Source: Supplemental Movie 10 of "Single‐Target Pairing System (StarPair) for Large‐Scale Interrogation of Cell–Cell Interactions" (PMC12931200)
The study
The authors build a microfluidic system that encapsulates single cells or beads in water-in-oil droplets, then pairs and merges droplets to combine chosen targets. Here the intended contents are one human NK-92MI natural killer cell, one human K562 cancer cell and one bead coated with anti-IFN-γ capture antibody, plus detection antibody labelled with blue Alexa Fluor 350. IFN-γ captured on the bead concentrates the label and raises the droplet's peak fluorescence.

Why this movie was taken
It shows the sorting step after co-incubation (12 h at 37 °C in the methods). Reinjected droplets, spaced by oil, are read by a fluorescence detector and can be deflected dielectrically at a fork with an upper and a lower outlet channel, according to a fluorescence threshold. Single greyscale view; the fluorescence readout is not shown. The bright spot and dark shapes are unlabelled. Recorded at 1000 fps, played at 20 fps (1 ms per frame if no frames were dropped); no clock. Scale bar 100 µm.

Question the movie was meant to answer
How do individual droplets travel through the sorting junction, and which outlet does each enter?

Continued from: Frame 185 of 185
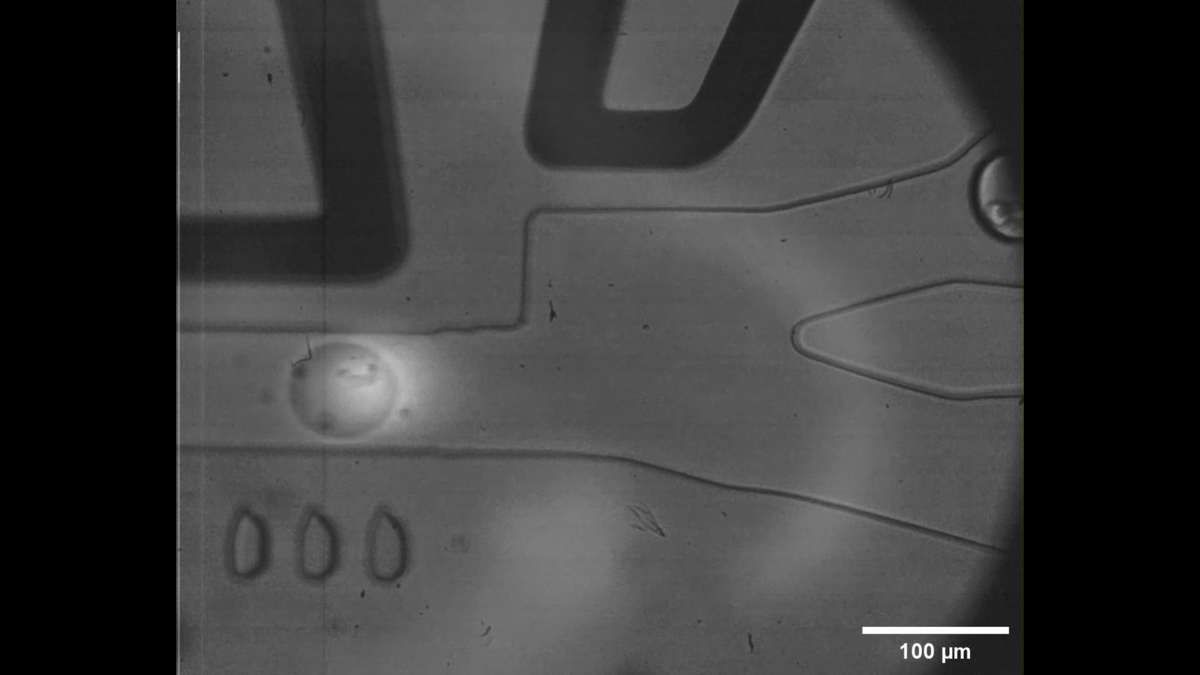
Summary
Each droplet is a sealed chamber in which an NK cell's secretion during the earlier incubation should accumulate as IFN-γ on a capture bead. The sorter reads the bead-bound label and, above threshold, should pull the droplet toward an electrode; the rest follow the oil. At 1 ms per frame, the movie covers about 185 ms, too short for secretion or synapse formation. Droplets one and two take the lower outlet by 20 ms. The third is pulled up by 45 ms. The fourth sinks, and the fifth is at the upper outlet's mouth by 70 ms. The sixth, seventh and eighth, then a small droplet, go down between about 80 and 120 ms. The ninth goes up by 141 ms and the tenth goes down by 150 ms. The eleventh goes down by 163 ms, and the twelfth up by 185 ms. Selected droplets rise about 70–80 µm within about 4 ms, deform against the wall, then round up as the pull weakens. Their contents shift within milliseconds.

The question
The movie answers the routing question clearly. Of twelve full-size droplets with known outlets, four go up (three, five, nine, twelve) and eight go down, along with two small droplets. The first is already in its outlet at frame 1, and the thirteenth is undecided at frame 185. Unselected droplets rise about 14–20 µm, slow and sink beneath the divider (frames 144–150). Selected ones are pressed to the upper wall, then enter the upper branch at about 20 µm/ms (frames 45–46, 70–76, 141–144, 173–185).

The paper's cell-free control movies support this reading. With IFN-γ (Movie 8), the two droplets seen crossing to the upper outlet each carry one compact dark body, while the 16 with no visible bead go down. Without IFN-γ (Movie 9), all 15 tracked go down, including three with such a body. The lower branch is therefore the default, and the compact dark bodies here are probably beads. Why each droplet was chosen is still only partly answered: neither fluorescence nor the field is shown, so sorting accuracy cannot be judged.

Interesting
First, droplets with apparently similar contents take opposite routes: four and seven go down and five goes up, yet each seems to hold two cells and a bead. This could reflect variable NK secretion, or a missing NK cell or target. I am confident of the routes, but not of the cell identities or cause. The third is also the largest (about 76 µm against 60–69 µm), so it may contain an extra merged droplet. Dyeing each cell type and recording each droplet's peak with its image would test this.

Second, the tenth droplet's probable cells go from 40 µm apart to touching or overlapping within milliseconds, while the eleventh's stay in contact throughout. Internal flow can therefore mimic conjugates, and might also break weak ones. The first point is fairly sure, the second a guess. Imaging the same droplets at rest and after sorting, with or without LFA-1 blockade, would test it.

Third, possible fragments appear in an unselected droplet (six) and a selected one (twelve). Killing and IFN-γ secretion might be uncoupled between pairs, but confidence is low because debris looks alike. IFN-γ from NK cells is also known to raise MHC class I on K562 cells and so protect them from killing (PMC6917608), so a strong signal need not mean a dead target. A caspase or membrane-integrity dye, read alongside IFN-γ and with target-free controls, would test it.

